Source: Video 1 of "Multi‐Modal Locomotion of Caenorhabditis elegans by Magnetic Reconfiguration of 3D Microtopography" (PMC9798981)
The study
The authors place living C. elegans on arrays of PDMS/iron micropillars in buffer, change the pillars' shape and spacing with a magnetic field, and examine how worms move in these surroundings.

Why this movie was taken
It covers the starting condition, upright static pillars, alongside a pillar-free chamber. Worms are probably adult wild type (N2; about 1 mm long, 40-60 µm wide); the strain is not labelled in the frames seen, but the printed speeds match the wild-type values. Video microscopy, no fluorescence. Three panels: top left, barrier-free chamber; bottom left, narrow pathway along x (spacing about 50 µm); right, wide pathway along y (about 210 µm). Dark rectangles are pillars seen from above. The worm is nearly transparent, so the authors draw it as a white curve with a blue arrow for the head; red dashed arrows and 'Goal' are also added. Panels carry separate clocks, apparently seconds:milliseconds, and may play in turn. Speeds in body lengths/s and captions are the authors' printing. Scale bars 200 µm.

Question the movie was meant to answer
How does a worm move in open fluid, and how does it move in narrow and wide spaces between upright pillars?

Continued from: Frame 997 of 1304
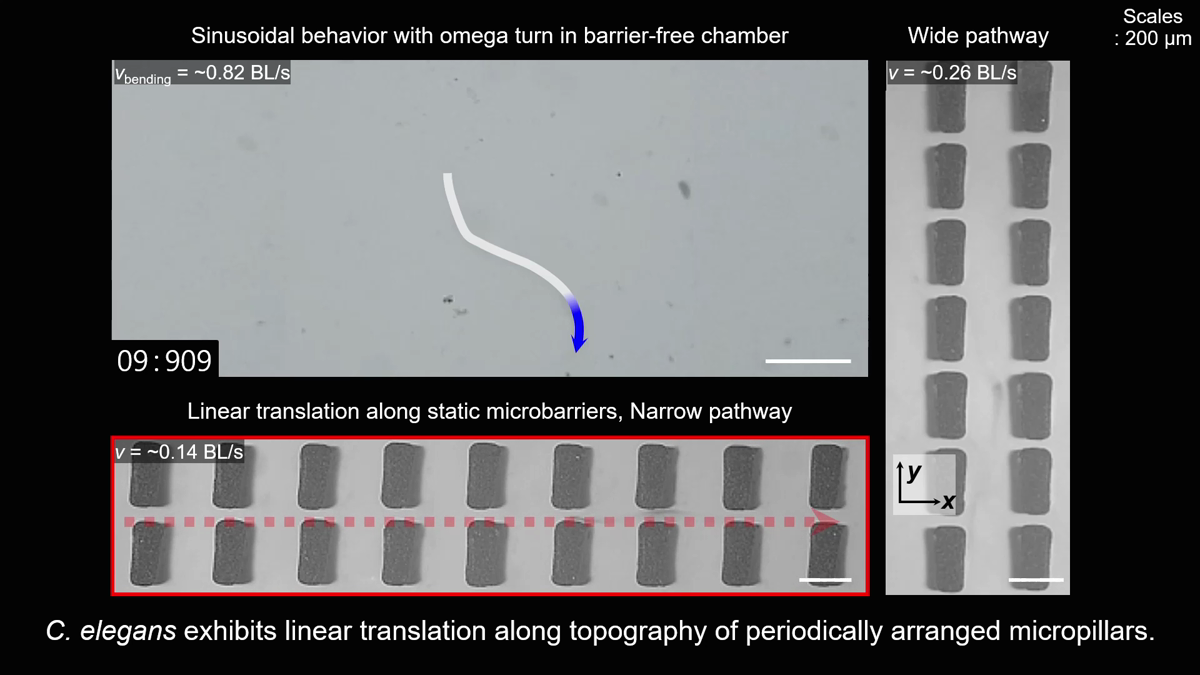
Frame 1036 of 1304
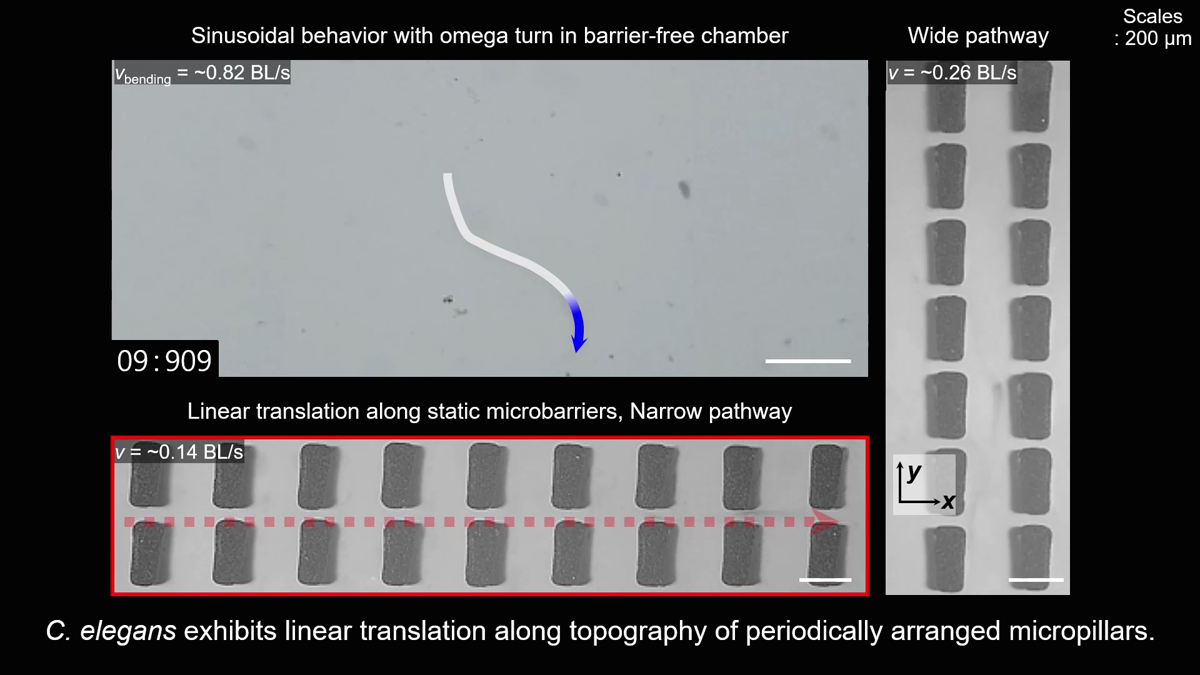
The worm in the narrow lane keeps moving forward and is now close to the end of the marked route. Its body advances a further 0.25-0.3 mm, from the sixth to eighth pairs to the seventh to just short of the ninth, at about the pace of its preceding run.

The darker stretch of trunk that slants across the lane beside the seventh pair, with a straighter stretch ahead, is one phase of the shallow bending that has continued all along the lane. Dorsal and ventral muscles are probably alternating, with the trunk swinging until the narrow gap stops it. Whether the pillars then offer something to push against remains unproven, because contact is not resolved, but a worm that still slips for most of each wave can be getting only brief help from them.

Dark, brief shapes reappear beside the ninth pair, so a neighbour has probably stayed near the edge of view rather than left for good. The other two worms remain unchanged.

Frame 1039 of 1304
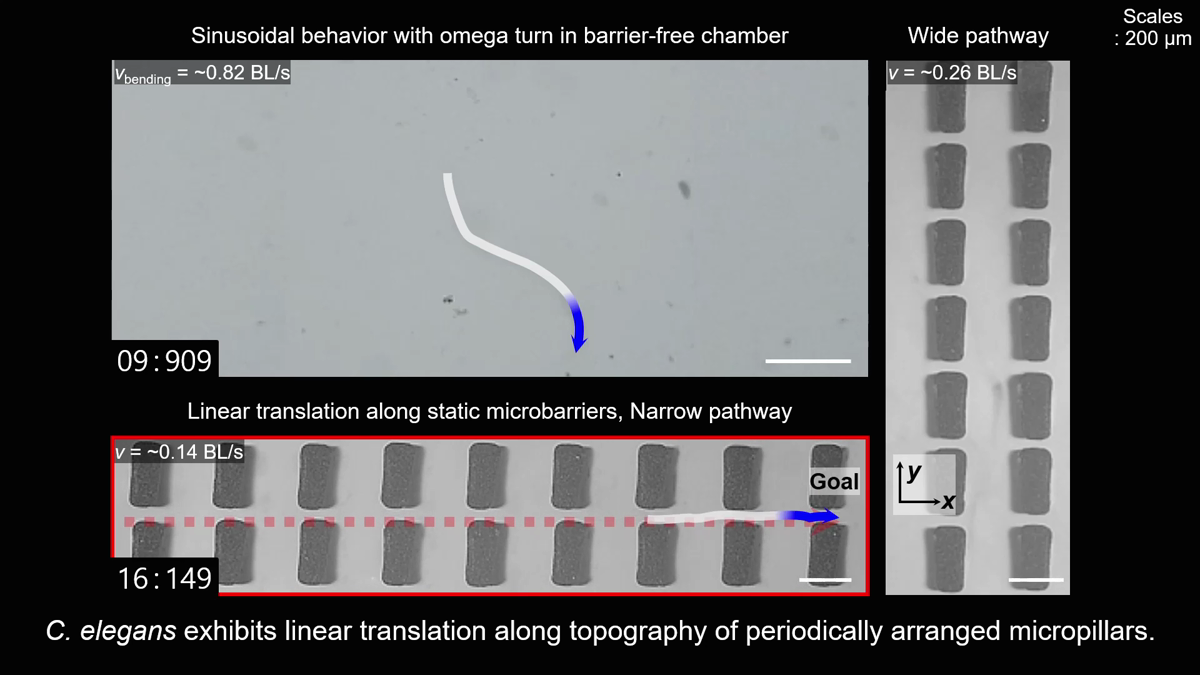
The worm in the narrow lane has completed its run head-first. The authors' tracing puts its head at the ninth pillar pair, marked as the goal, and its tail near the seventh. Its nearly straight body deviates sideways by only some tens of micrometres, consistent with the shallow dorsal and ventral bends seen during the run, although a drawn line may smooth out real undulations.

The head has advanced about 2 mm from the first tracing, at the third pair. The clock, 16.149 s, equals the length of the moving footage at about 30 frames/s, so the run is in real time and the average is roughly 0.12 mm/s, or 0.17 traced body lengths per second. That average hides an uneven course: two stalls took about 5 s together, and the worm made nearly 0.2 mm/s in its long final run. Stalling therefore slows this worm as well as slipping does.

The printed 0.14 BL/s would fit a body nearer 0.9 mm, so this worm may be a larger young adult whose faint tips were left undrawn. The other two worms remain unchanged.

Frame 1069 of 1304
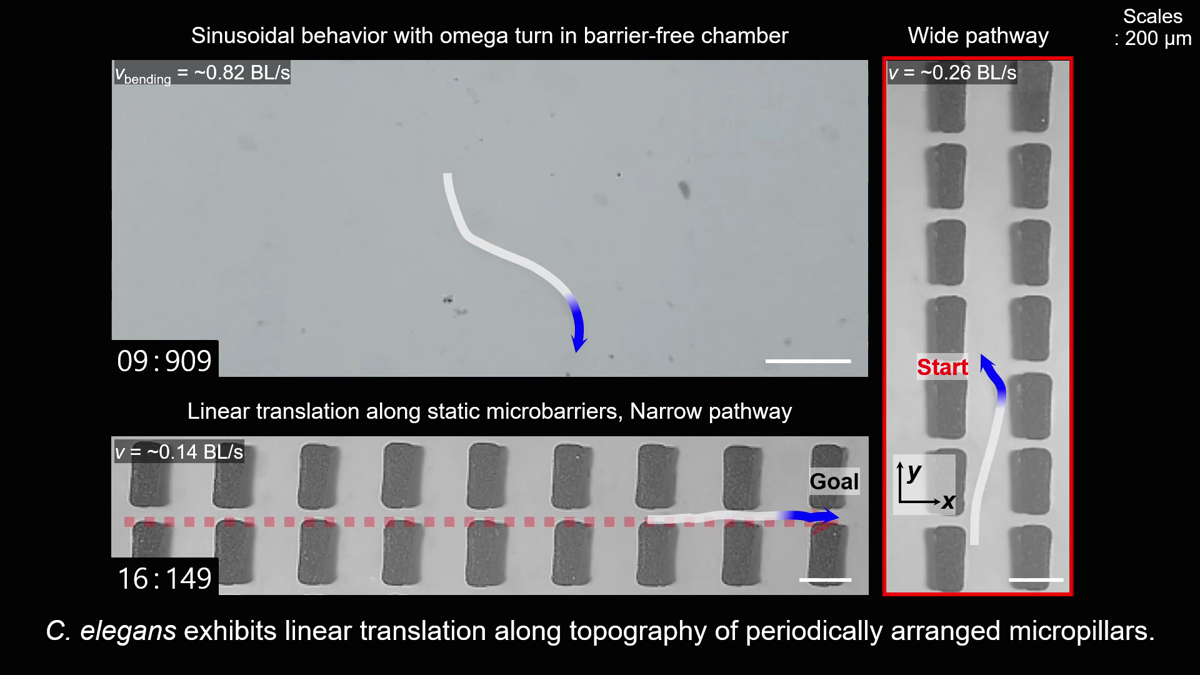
The worm in the wide lane is set to travel head-first along the lane with a stronger bend than its narrow-lane counterpart. Its traced trunk slants from beside the lowest pillars of one row to the fifth pillar of the opposite row, where the head turns back across the lane. The faint smear I first placed beside a pillar was thus only the front part of a body about 0.7 mm long.

The body swings about 0.1 mm sideways, using much of the lane's width. Head and neck muscles have probably contracted on the side facing away from the nearby pillar, starting a new bend that the motor circuit could pass rearward. If the trunk touches that pillar, it might gain a solid point to push against, but contact is unproven.

The printed 0.26 BL/s is nearly twice the narrow-lane speed, which would fit larger bends giving more thrust per wave. No movement is visible yet, and the other worms remain unchanged.

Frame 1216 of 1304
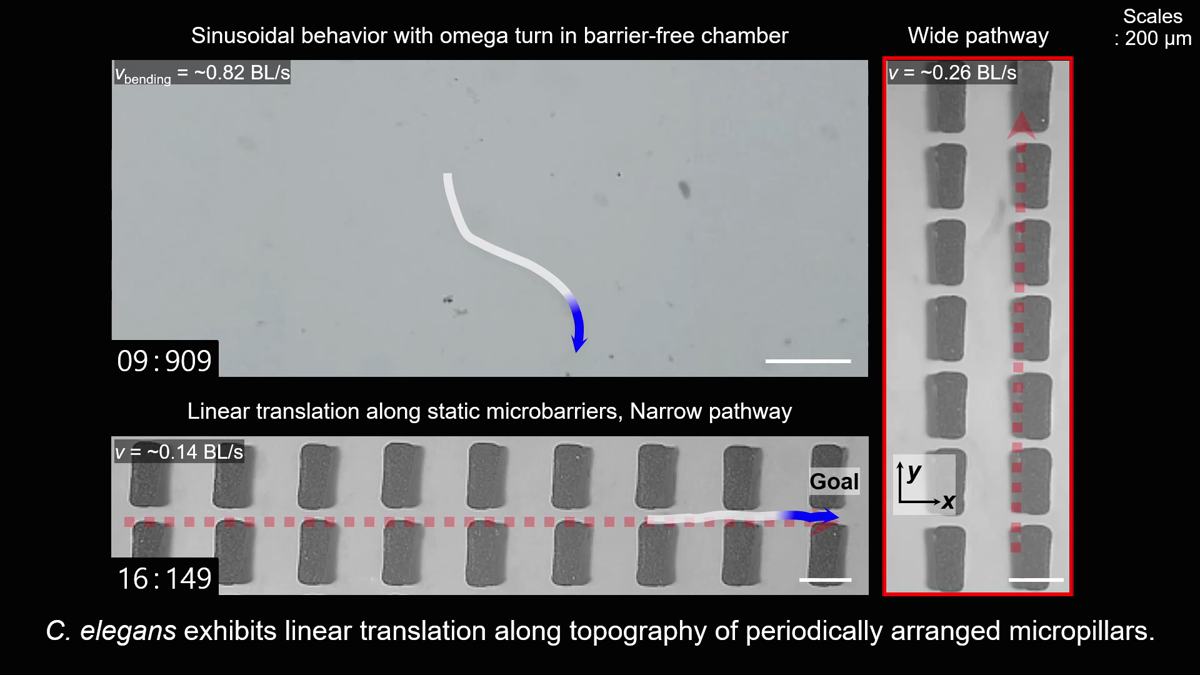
The worm in the wide lane swims forward by passing bends from head to tail that alternate between its two sides. It first bows toward one pillar row, then the other, near the fifth pillars from the far end. Each new bulge forms near the front and slides rearward past the pillars while the body moves the other way, as expected if head motor neurons start the bend and stretch feedback passes it back through the body-wall muscles. By the latest cycles the bulges form beside the third and fourth pillars. The front advances about 0.65–0.7 mm, roughly one traced body length, in the direction its head was marked.

The bulge shifts sideways by about 0.12 mm, so dorsal and ventral muscles swing the trunk much farther than in the narrow lane. At 30 frames/s one cycle lasts about 0.5-0.65 s, close to the narrow-lane worm's 1.8 cycles/s, so the wider lane changes bend depth far more than rhythm. Each bulge comes very close to a pillar, which could add thrust or passively steer the worm, but a bend that slides back past the pillars is not anchored on them. Touch is unproven, and fluid drag could supply most of the push. The other two worms do not change.

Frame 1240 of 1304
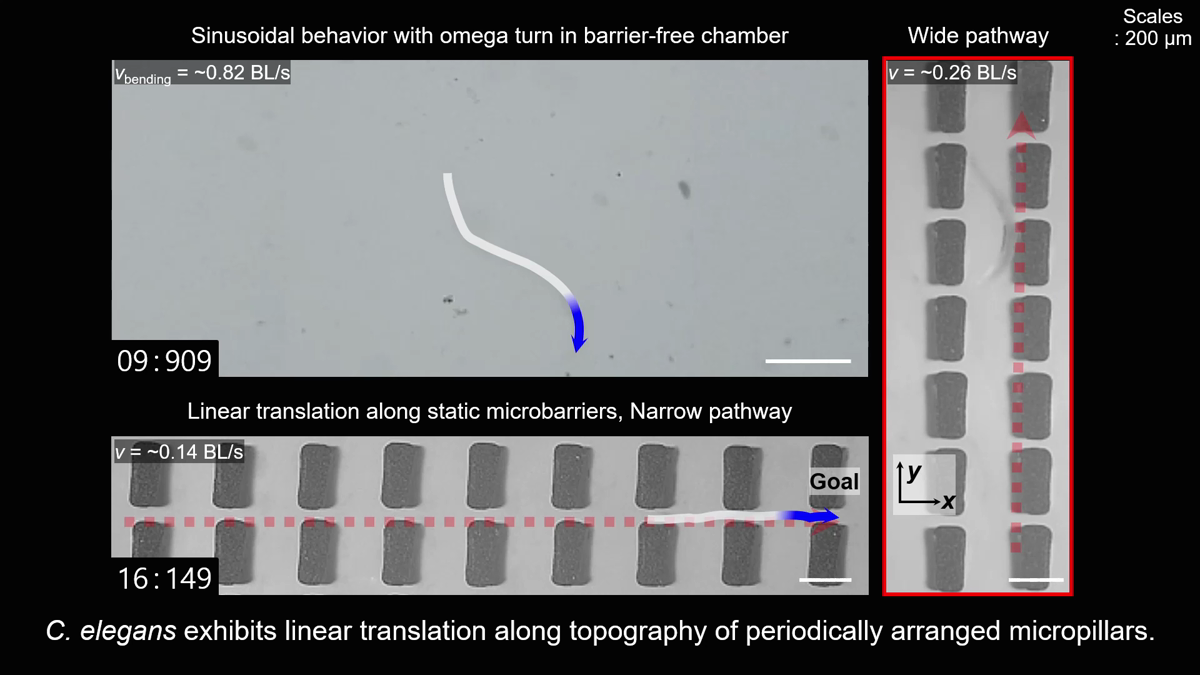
The worm in the wide lane keeps swimming by passing bends from head to tail, seen here in its clearest cycle. A bulge toward one pillar row forms just behind the head beside the second pillar from the far end, then slides back about 0.25 mm toward the third while the front stays almost in place. This fits head motor neurons starting each bend, and stretch feedback probably passing it rearward through the body-wall muscles.

The worm has just made a similar bend about 0.1–0.15 mm farther back, so one cycle gains only about a fifth of its traced length. The narrow lane's clock showed real-time playback at about 30 frames/s, which makes this cycle about 0.5 s, typical of swimming rather than crawling and slightly quicker than this worm's first cycles.

Because the bulge slips backward past the pillars, the pillars are not fixed footholds. They may still add brief pushes or guide the worm, alongside fluid drag. In arrays with posts 425–475 µm apart, worms gain almost a full wavelength per cycle and exceed 1.3 mm/s (PMC2430527); this worm is far from that mode.

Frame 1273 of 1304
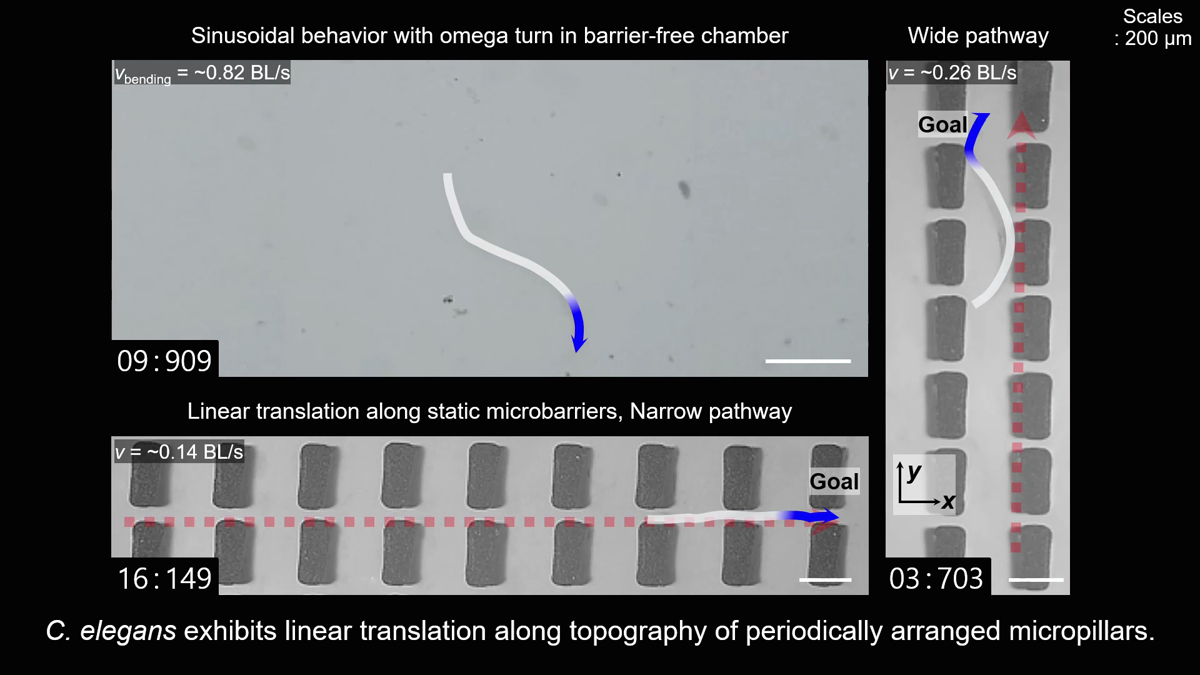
The worm in the wide lane has finished its run head-first in a clear double bend. The authors' tracing shows the trunk bowed toward one pillar row, while the front has already turned beside the second pillar of the opposite row and the head points back across the lane. The two bends lie about 0.3 mm apart, close to one pillar spacing, so half a swimming wave happens to match the array; whether pillars impose that match is unproven.

The traced head agrees with the very faint front of the body just before, about 0.15 mm ahead of the part that is easily seen. The bend toward the opposite row is therefore the newest one, begun at the head, and the bulge behind it is the older one on its way to the tail.

The head advanced about 0.9 mm; in 3.703 s, which again matches real-time playback, that is about 0.24 mm/s, roughly twice the narrow-lane average and only a little above that worm's pace when it was not stalled. The printed 0.26 BL/s would then imply a body near 0.9 mm, close to adult size, although about 0.75 mm is traced. Deeper bends probably raise thrust, but different individuals and the narrow-lane stalls may account for much of the difference. No worm moves after the tracing.

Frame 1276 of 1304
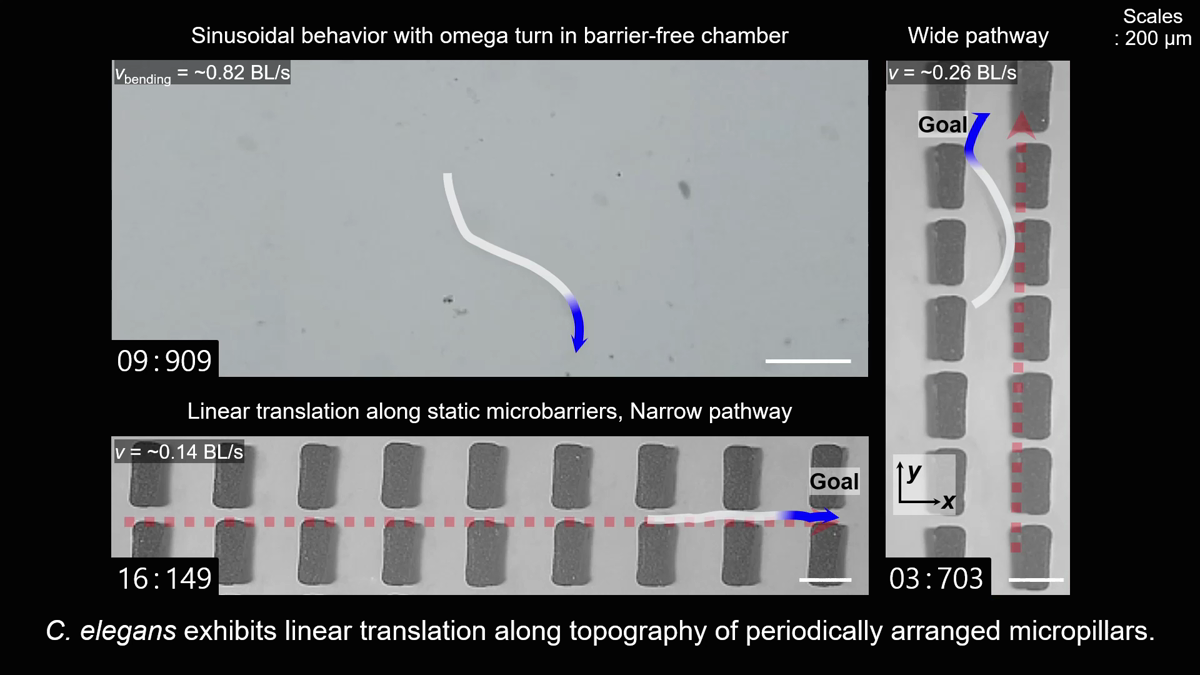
None of the three worms moves over this interval: each is held in its final traced posture with its clock stopped, so there is no new muscle activity to read.

The held postures do allow a comparison. The swimmer in open fluid and the worm in the wide lane both carry opposite curves along the body, whereas the narrow-lane worm is almost straight. The same dorsal-ventral motor circuit could produce all three, with pillar spacing limiting how far each contraction swings the body. The open-chamber value, 0.82 BL/s, is labelled as bending speed, so it does not show that this worm travels faster than the 0.14 and 0.26 BL/s lane worms.

In the wide lane, a sliver of the real trunk shows on the inner side of the traced bulge. The body may therefore lie slightly farther from the pillar than drawn, or simply be wider than the line, which leaves contact there unproven.

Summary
*C. elegans* swims by bending a pressurised body. From other work, cholinergic motor neurons contract muscle on one side while GABAergic neurons relax the other, and stretch feedback helps carry each bend rearward. All three clocks match real-time playback.

In the open chamber (clock ending at 9.909 s), the worm folded into an omega-like loop, curled tightly again at its other end (by frame 256), then thrashed at roughly 1–1.5 cycles/s with bends running rearward from its leading end (256–463). It advanced in short spurts of about 0.1 mm/s but kept changing course.

In the narrow lane (16.149 s), another worm sent shallow head-to-tail waves at about 1.8 cycles/s the whole way. It stalled twice while still bending (about 556–628 and 745–835), then ran to the goal by frame 1039. The traced head advanced about 2 mm.

In the wide lane (3.703 s), a third worm passed deeper bends from head to tail at about 1.5–2 cycles/s (1129–1240), and its head advanced about 0.9 mm. Pillar spacing probably limits how far muscle can swing the body, changing bend depth with little change in rhythm and without requiring a different motor circuit.

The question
The movie answers in good part. In open fluid the worm makes large bends and one loop; although its spurts reach about 0.1 mm/s, it ends only about 0.26 mm from where the loop opened, some 8.5 s earlier. Both lanes turn similar waves into a persistent straight course: 0.12 mm/s on average in the narrow lane, nearly 0.2 mm/s in its long run (850–997), and 0.24 mm/s in the wide lane. The pillars' clearest effect here is to hold direction and set bend depth.

The cause of the twofold difference between lane averages is not settled. The narrow-lane stalls explain much of it, each condition follows one worm, body sizes may differ, and contact with pillars was never resolved. The open-chamber 0.82 BL/s is a bending speed and cannot be ranked against lane speeds.

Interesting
1. In the wide lane, bends slid backward past the pillars (for example 1231–1240), gaining only about 0.14 mm per cycle. Worms among posts 425–475 µm apart gain almost a full wavelength per cycle (PMC2430527); pillars here are about 280–330 µm apart. These worms may swim mainly by fluid drag, with brief pushes. Confidence is moderate. Test it by varying spacing around half a wavelength and measuring deflection of soft pillars.

2. The narrow-lane worm stalled while its forward waves continued, and during the second stall its head swung into the same side gap about once per cycle (757–805). Missing the next entrance is a likelier cause than a pause or reversal. I am confident of the swings, less so of the cause. In the authors' companion movie of twisted pillars, a touch-insensitive *mec-4* worm still moved straight but slower than wild type (printed 0.11 against 0.20 BL/s), so touch may aid speed. Score entrance misses in *mec-4* and wild-type worms in the upright lane.

3. Neighbouring worms crossed the narrow lane through gaps within rows, while the followed worm put its head into such gaps and returned (757–805, 973–988). A trunk still held between pillars may pull the head back into line, so entry angle may select the route. I am fairly sure bodies crossed, but unsure of the cause. Track many labelled worms, vary gap size and entry angle, and score exits.

